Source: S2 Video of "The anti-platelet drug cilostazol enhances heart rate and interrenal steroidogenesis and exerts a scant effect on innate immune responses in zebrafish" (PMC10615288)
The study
The authors keep zebrafish embryos in water containing cilostazol, an anti-platelet drug that inhibits phosphodiesterase-3, and test what it does to heart rate, to the steroid-producing interrenal tissue and cortisol, and to neutrophils and macrophages after tail fin amputation.

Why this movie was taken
It is the representative vehicle-control recording for the heart rate measurements; companion movies show an untreated (blank control) embryo and one in 100 µM cilostazol. One live wild-type embryo at 3 days post-fertilization is filmed in a single panel, having been kept from 10 hours post-fertilization in egg water with 0.18% DMSO, the drug's solvent, and no drug. There is no fluorescent marker: this is oblique-illumination light microscopy. Videos were recorded at 25 frames per second; heart rate was measured from pixel-intensity changes in a region chosen over the heart. No clock, scale bar or label is visible in the supplied frames, and the heart is not marked.

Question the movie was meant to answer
How does the heart beat, and at what rate, in an embryo exposed only to the solvent?

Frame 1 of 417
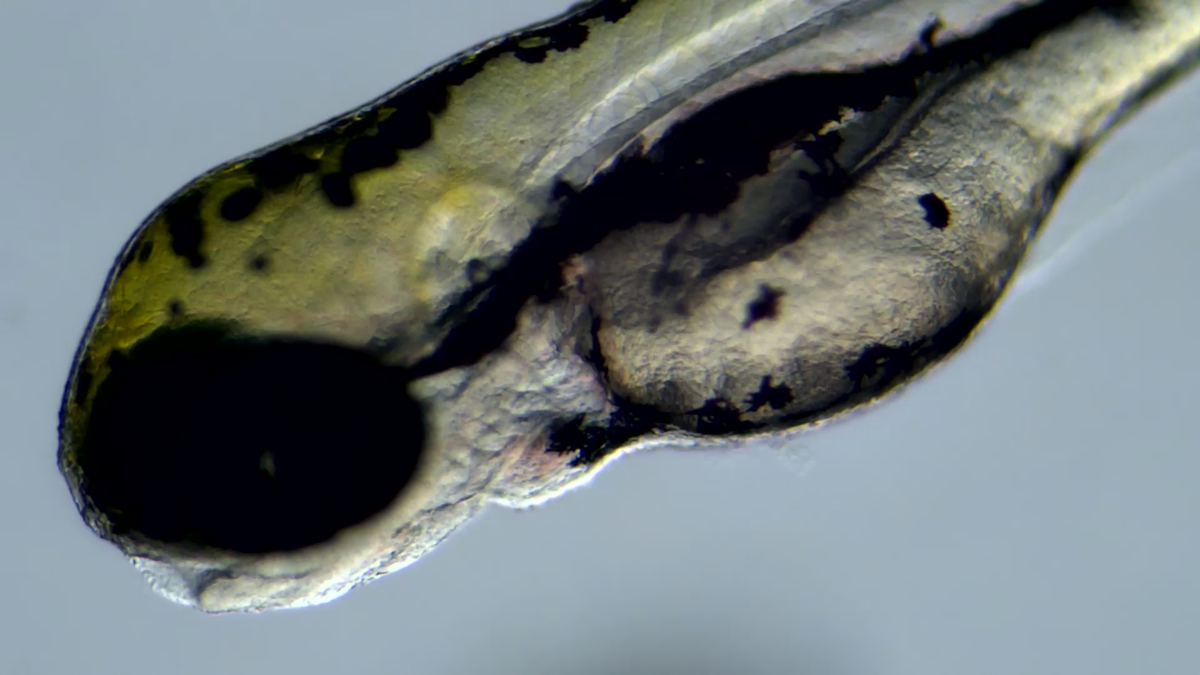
This 3-day zebrafish embryo pumps blood with a two-chambered heart tucked under the throat, between the eye and the front of the yolk. Venous blood crosses the yolk into the atrium, passes to the ventricle, and leaves through the outflow tract toward the gill arches. In zebrafish, pacemaker cells where the veins enter the atrium start each beat, and the signal pauses at the atrioventricular canal so that the atrium empties before the ventricle contracts. Cyclic AMP speeds this pacemaker. Phosphodiesterase-3 breaks cAMP down, so inhibiting it with cilostazol would be expected to raise the rate. This embryo received only DMSO, so its beat shows what the solvent alone does.

The embryo looks healthy: the eye is fully pigmented, melanophores line the back and yolk, and the body wall fits closely beneath the heart, with no swollen pericardium to suggest circulatory failure. A pinkish patch just in front of the ventral melanophores is probably haemoglobin in red cells filling a heart chamber, most likely the ventricle; the unpigmented tissue above it, against the yolk, may include the atrium. One still frame cannot show the phase of the beat or its rate.

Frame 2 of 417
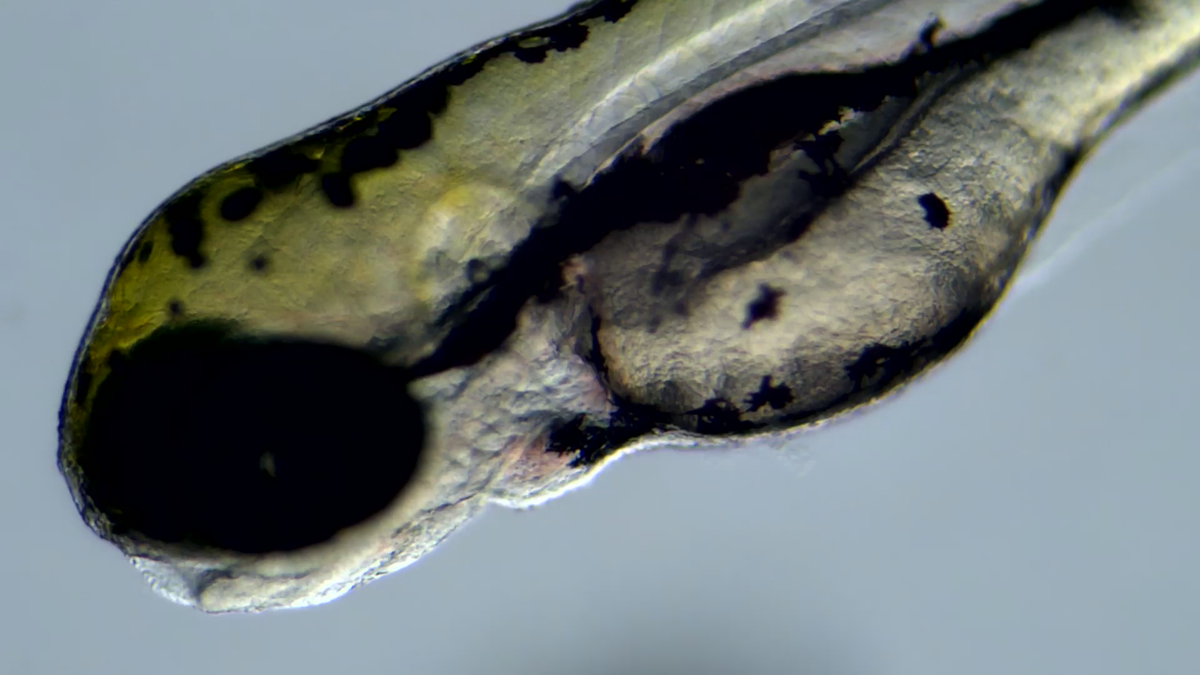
The ventricle is close to fully filled, and the atrium, already empty, is probably starting to take in venous blood. Over this single step, 40 ms at 25 frames per second, the pinkish patch in front of the ventral melanophores deepens slightly, while a faint tint appears behind and above it, right against the yolk where the atrium should lie. The eye, yolk and nearby pigment cells stay in place, so the embryo itself has not shifted. Haemoglobin absorbs light, so a deeper tint suggests more red cells in the light path. The same absorption change is what makes a pixel-intensity trace over the heart follow the beat.

The ventricular change is small, and a chamber wall moving across the path could also produce it. The atrial contraction that filled the ventricle is not shown, because the tissue against the yolk is already pale in the first frame, so its role is inferred. In other zebrafish of this age a beat usually lasts about 0.3 to 0.5 s, so this step would cover only about a tenth of a cycle, too little to give a rate.

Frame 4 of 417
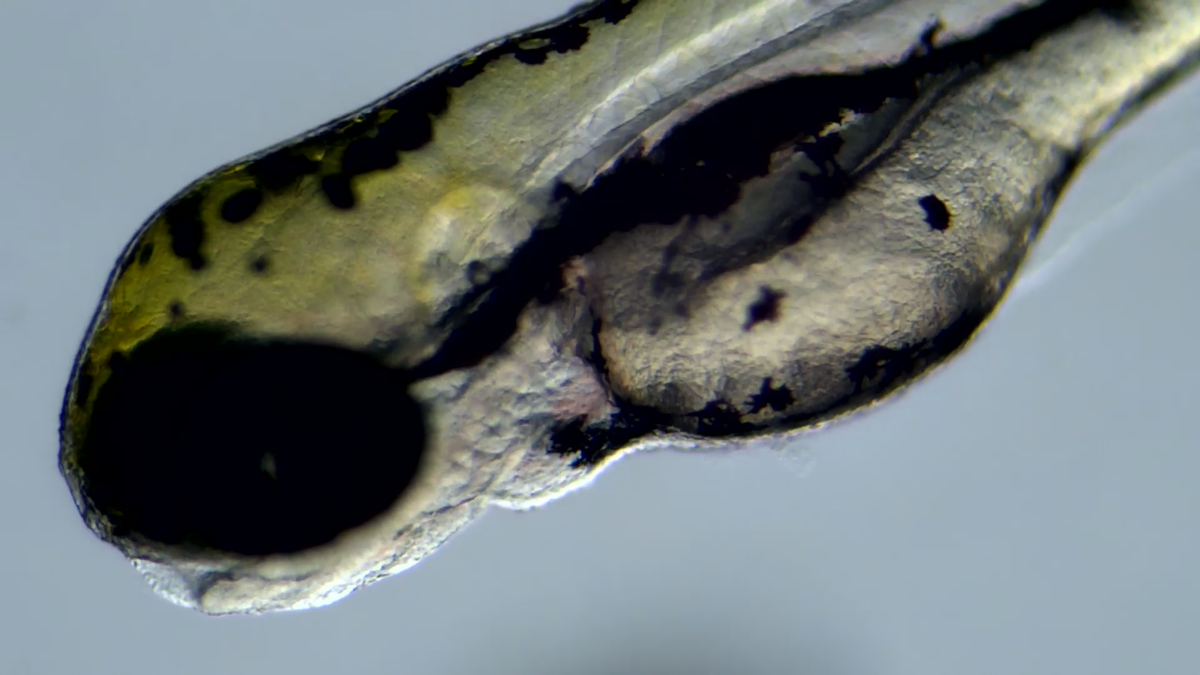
The ventricle has probably contracted and emptied while the relaxed atrium refills. Over these 80 ms, the haemoglobin tint in front of the ventral melanophores fades progressively until it is almost gone, while the tint behind and above it, against the front of the yolk, spreads and deepens. The whole body rocks very slightly as one piece, but a shift or a lighting flicker would not push two neighbouring places in opposite directions. The changes fit two chambers filling and emptying in alternation, which strengthens the ventricle and atrium assignments.

Underneath, ventricular cardiomyocytes are probably shortening together after the delayed signal crosses the atrioventricular canal, driving red cells into the outflow tract. The atrium, already relaxing, would take in venous blood arriving over the yolk. Some of its blood could instead be leaking back from the ventricle, because valve leaflets are only just forming at about this age (PMC8794269); but the atrium began to redden on its yolk side before the ventricle paled, which fits venous inflow better. Neither the valve nor the canal is visible. Less than one full cycle has been seen, so the rate remains unknown.

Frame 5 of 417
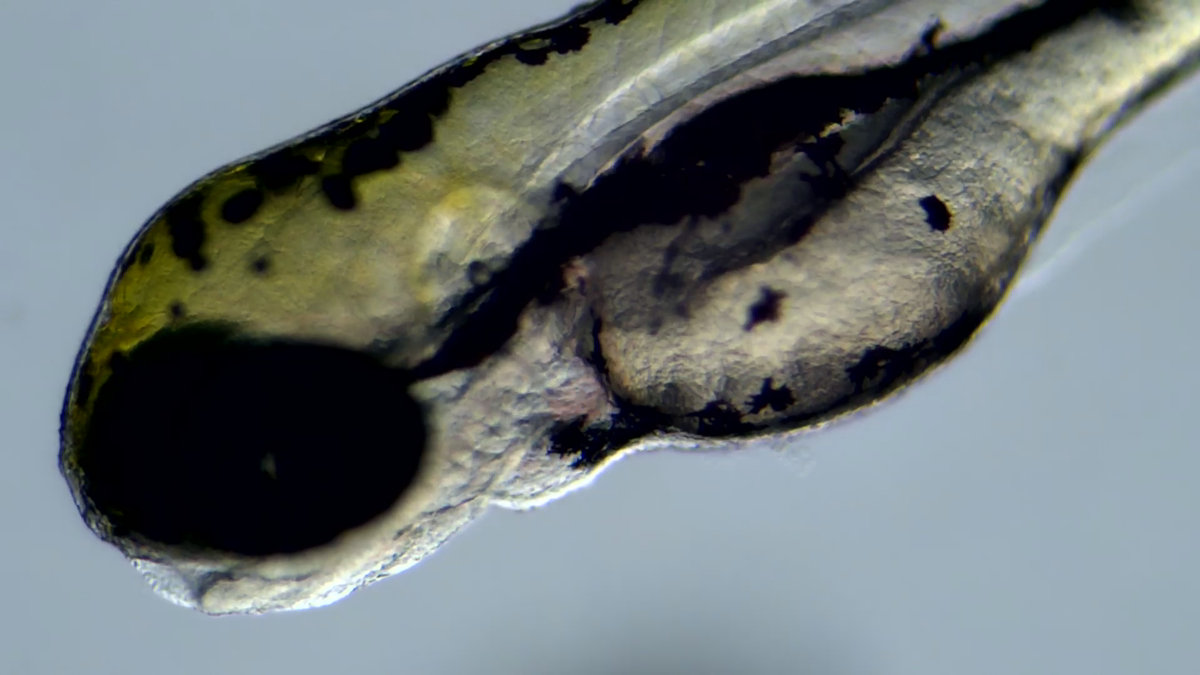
The atrium is probably still filling while the ventricle stays empty. In this 40 ms step the haemoglobin-tinted patch against the front of the yolk deepens a little and spreads forward, toward the eye, while the area in front of the ventral melanophores stays pale. The neighbouring pigment cells and yolk edge do not move. The patch was already growing in the previous interval, so this continues a trend and is unlikely to be a one-frame flicker.

Relaxed atrial muscle is thin and stretches easily, so venous pressure alone could distend it. The shortening ventricle may also draw the atrioventricular canal forward and help enlarge the atrium, but the canal is not visible here. The forward spread could instead be the first blood heading for the ventricle; the ventricle's failure to redden argues against much transfer yet. The movie has covered 160 ms without a full cycle, so the rate is still undetermined.

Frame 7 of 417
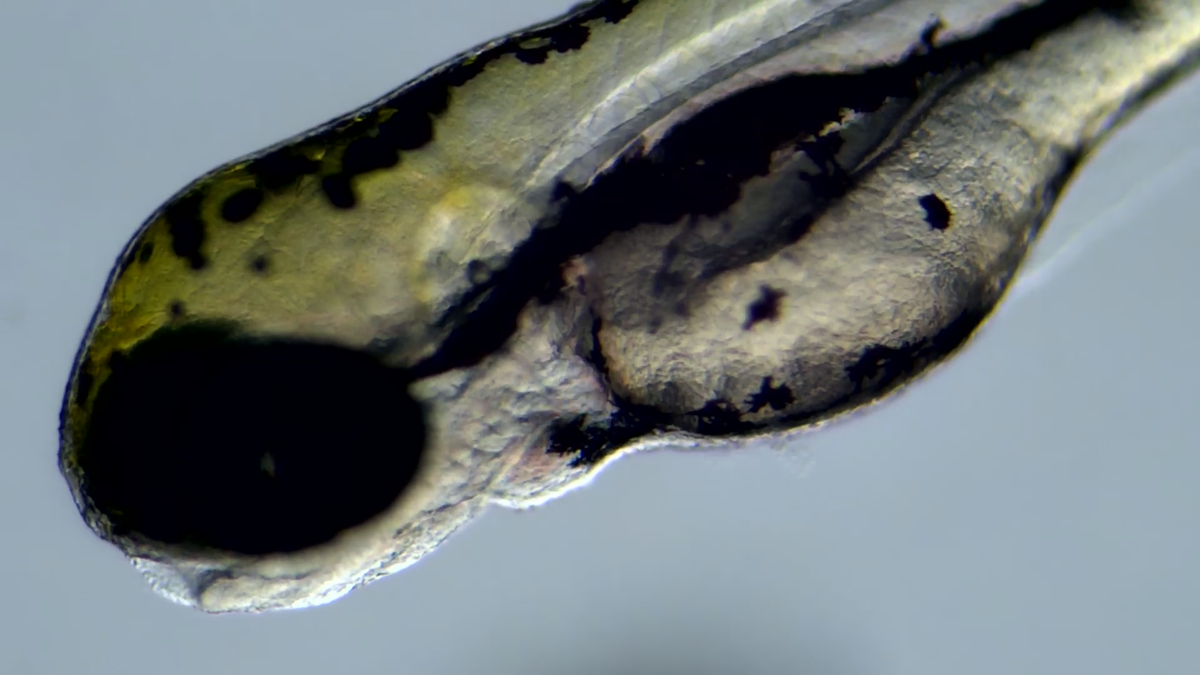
The atrium has now contracted and passed its blood to the ventricle. Over these 80 ms, the haemoglobin tint against the front of the yolk weakens slightly and then almost disappears, while the pale area in front of the ventral melanophores reddens, mostly in the second 40 ms. A loss behind matched by a gain in front is what forward flow predicts, and it gives the atrial emptying that was missing when the ventricle first appeared to fill. Atrial cardiomyocytes are probably shortening together and pushing red cells through the open atrioventricular canal into relaxed ventricular muscle, although neither canal nor valve is visible.

The ventricle has now gone from filled to empty to filled again, about one cycle. If this filling matches the first frame, the period is near 240 ms at 25 frames per second, roughly 250 beats per minute. That is shorter than the usual range I gave, and one coarsely sampled beat, or frames missing from this file, could mislead, so more beats are needed.

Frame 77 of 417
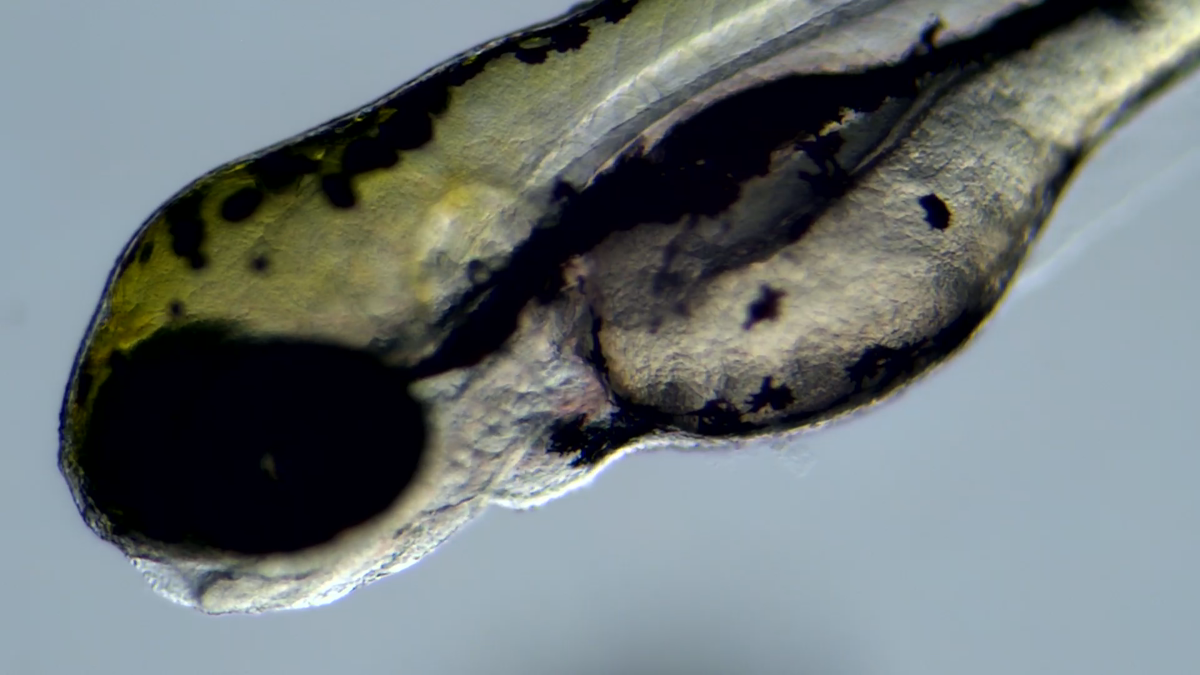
The heart is beating in the same regular two-chamber sequence about 2.8 s later, with no sign of failing. Over the latest cycle, the atrium against the yolk holds blood while the ventricle is pale. Its haemoglobin tint then shifts to the ventricle within one 40 ms step, while the ventricle's own tint fades over about 80 to 120 ms as the atrium refills. As the ventricle pales, a weaker tint appears just in front of it, toward the jaw, probably red cells passing through the outflow tract; this supports forward ejection. The abrupt transfer fits a brisk atrial contraction into relaxed ventricular muscle; slower emptying is probably ventricular systole against arterial resistance.

The full-atrium, empty-ventricle state returns after about six frames, and the ventricle has filled 12 times since the recording began, each fill following one atrial emptying. That gives about 248 beats per minute if 25 frames per second is true. This is fast for the age; lamp warming or a file that does not keep real time could explain it. DMSO's effect cannot be judged without the untreated embryo. The pericardium remains unswollen.

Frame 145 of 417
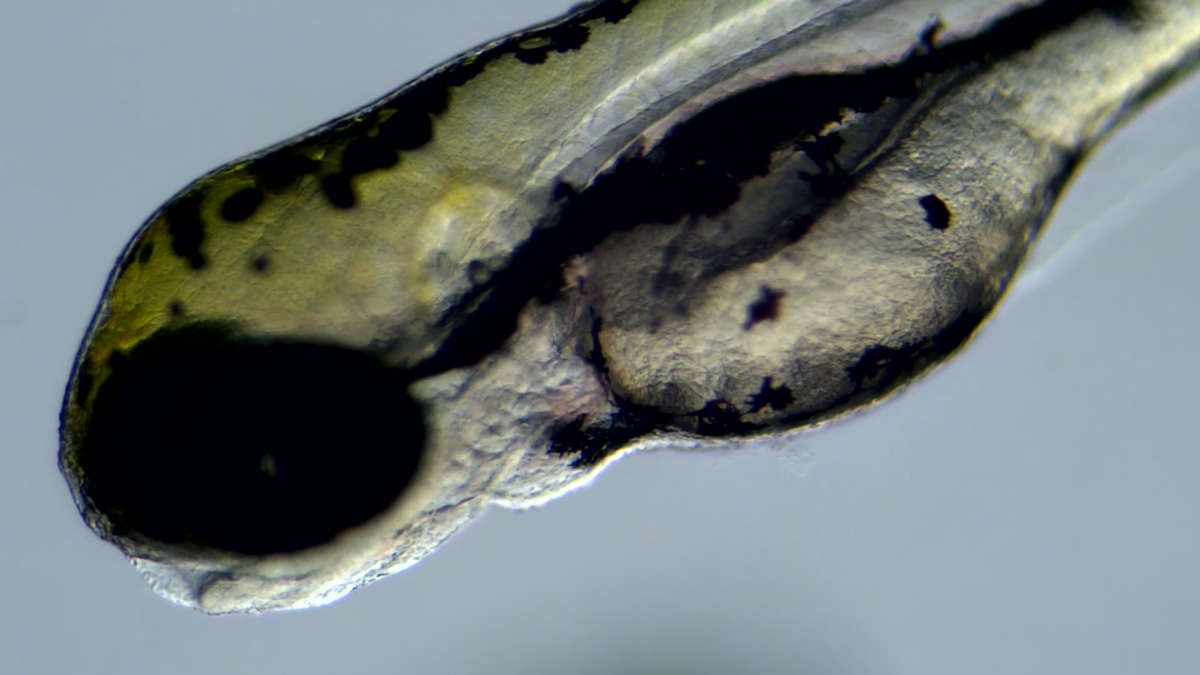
The heart has kept its rhythm, with atrium and ventricle still coupled one to one nearly 6 s into the recording. In the latest beat the haemoglobin tint leaves the atrium and fills the ventricle over about 80 ms; the ventricle then stays full briefly and loses nearly all its tint within a single 40 ms step. Coarse sampling makes any one beat misleading: taken over all the beats since frame 77, the ventricle fills in about 35 ms and empties in about 50 ms, so filling is still the quicker phase.

The atrium begins to redden while the ventricle is still well filled, and it does so first beside the yolk, where the veins arrive. Venous inflow into relaxing atrial muscle therefore probably starts the refill; this makes backflow from the ventricle less likely as its main source.

The cycle again lasts about six frames. Eleven ventricular fills follow eleven atrial emptyings since frame 77, without a dropped beat, and the rate is about 247 per minute, essentially unchanged, so the pacemaker appears steady.

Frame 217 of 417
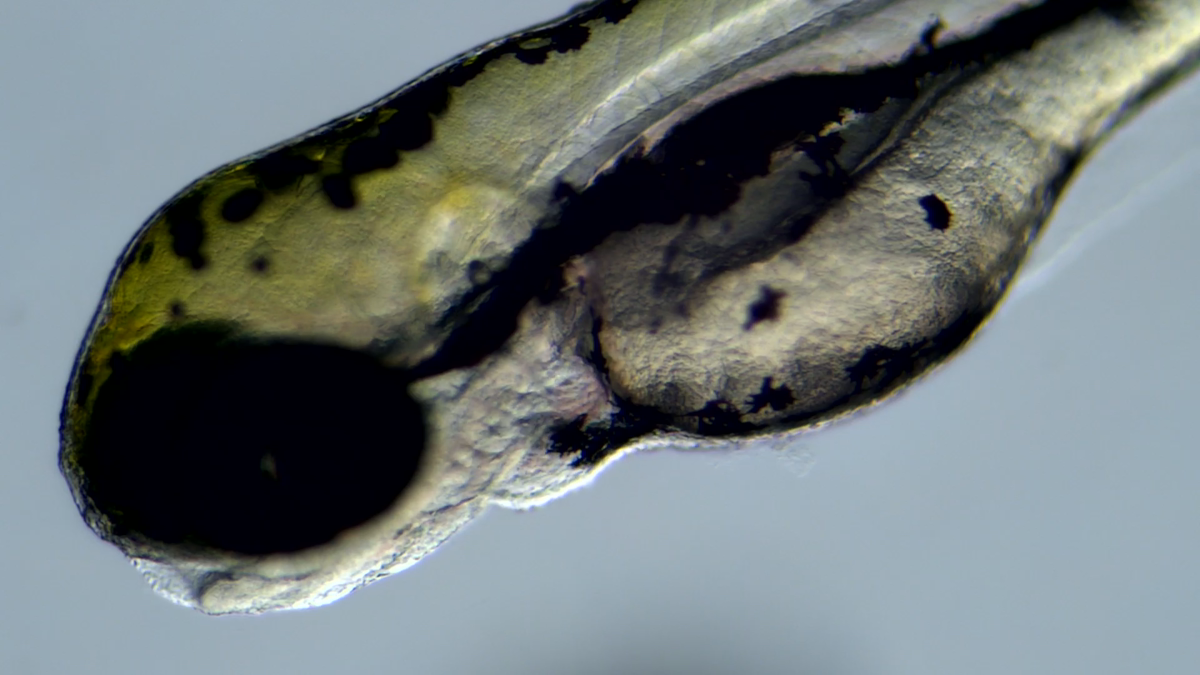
The pacemaker is still driving the atrium and ventricle one to one about 8.6 s into the recording, and the pump shows no visible decline. In the latest beat most of the atrial haemoglobin tint moves into the ventricle within a single 40 ms step, and the ventricle then pales over roughly 80 to 120 ms. That matches the beat near frame 77. Across all the beats since frame 145, filling takes about 30 ms and emptying about twice as long, as expected if the atrium empties into slack muscle but the ventricle ejects against arterial resistance.

The atrium again reddens before the ventricle is empty, supporting venous refill during ventricular systole. The patch in front of the ventricle reddens as the ventricle pales, again fitting ejection into the outflow tract. The atrium is slightly less full now than at frame 145, but about as far through its filling. Twelve beats have passed with none dropped, at about 247 per minute, so there is no rate drift worth noting. The pericardium remains unswollen, so there is no sign of fluid build-up from circulatory failure.

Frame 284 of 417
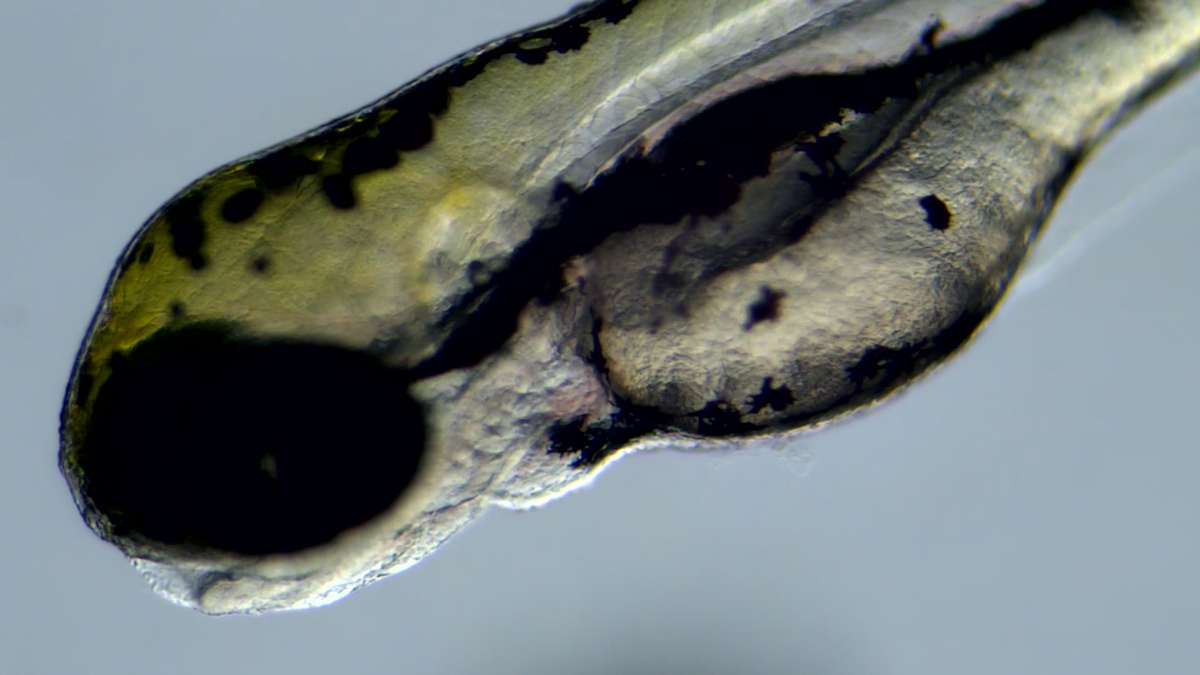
The heart is still working as a steady one-to-one pump about 11.3 s into the recording, with no dropped beat since frame 217. The atrium begins this beat full against the yolk and loses most of its haemoglobin tint over about 80 ms. It pales first beside the yolk, while its front still holds blood and the ventricle is still pale; only in the next 40 ms does the ventricle redden. That order fits contraction sweeping from the venous end of the atrium toward the canal, as pacemaker cells at the venous pole would produce. The ventricle then pales over roughly 80 ms, mostly in the second half, while the atrium reddens before ventricular emptying ends. Over the beats of this stretch, filling and emptying are nearly as quick, about 40 and 45 ms, so the contrast seen earlier is weak here.

The atrium returns to nearly the same full state after six frames and is slightly fuller than at frame 217. Eleven beats have passed, at about 246 per minute. Agreement with the earlier intervals is consistent with stable ion currents and calcium cycling in the pacemaker, though neither is reported here. Variation of about 10 ms between beats would escape notice, and DMSO's effect still needs the untreated embryo.

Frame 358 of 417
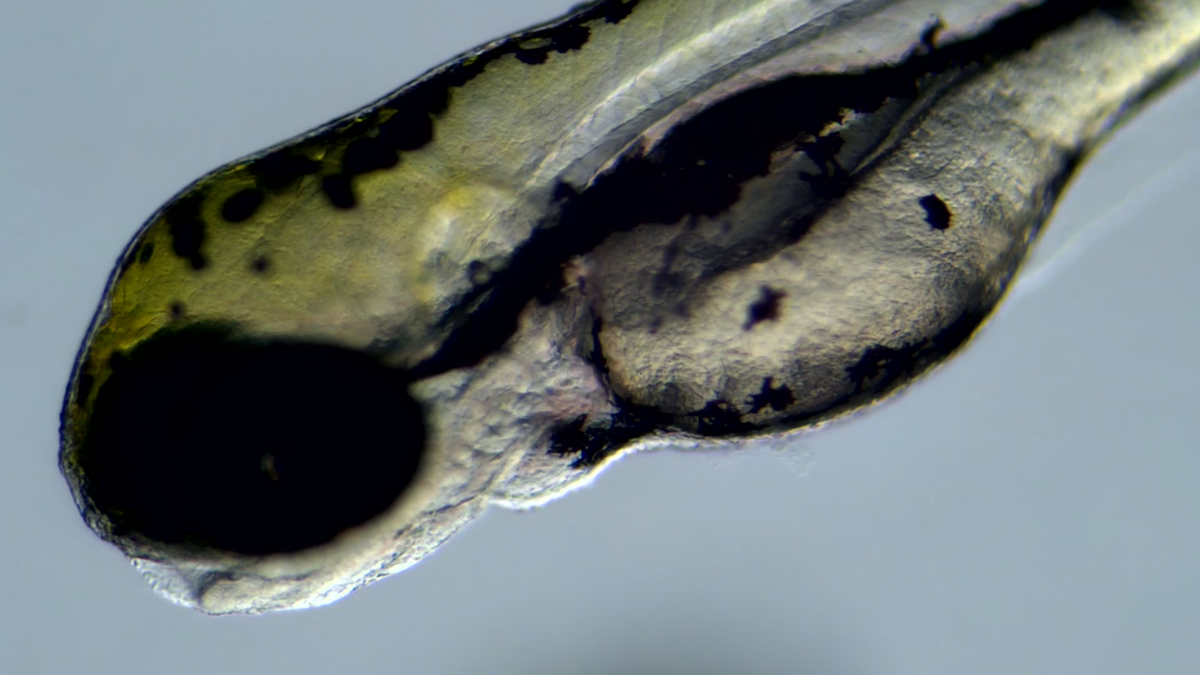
The heart is still pumping one to one at about 14.3 s, but the last frame catches the atrium slightly further into its beat. Within this cycle most atrial haemoglobin tint passes to the ventricle in one 40 ms step. The ventricle then deepens briefly and pales over about 120 ms while the atrium refills. Now the atrial tint weakens beside the yolk and deepens toward the front, though the ventricle has not reddened, so atrial cardiomyocytes are probably just starting to shorten at the venous end and pushing blood toward the canal, as in the beat before frame 284.

Six frames earlier the atrium was fuller, a small difference in where the beat was caught. Twelve beats have passed since frame 284, each atrial emptying followed by one ventricular fill, so the rate is still about 246 per minute and the heart has not sped up. Over these beats the ventricle again fills in about 30 ms and empties in about 65 ms. The pericardium stays unswollen, and nothing suggests the pump is failing in solvent alone.

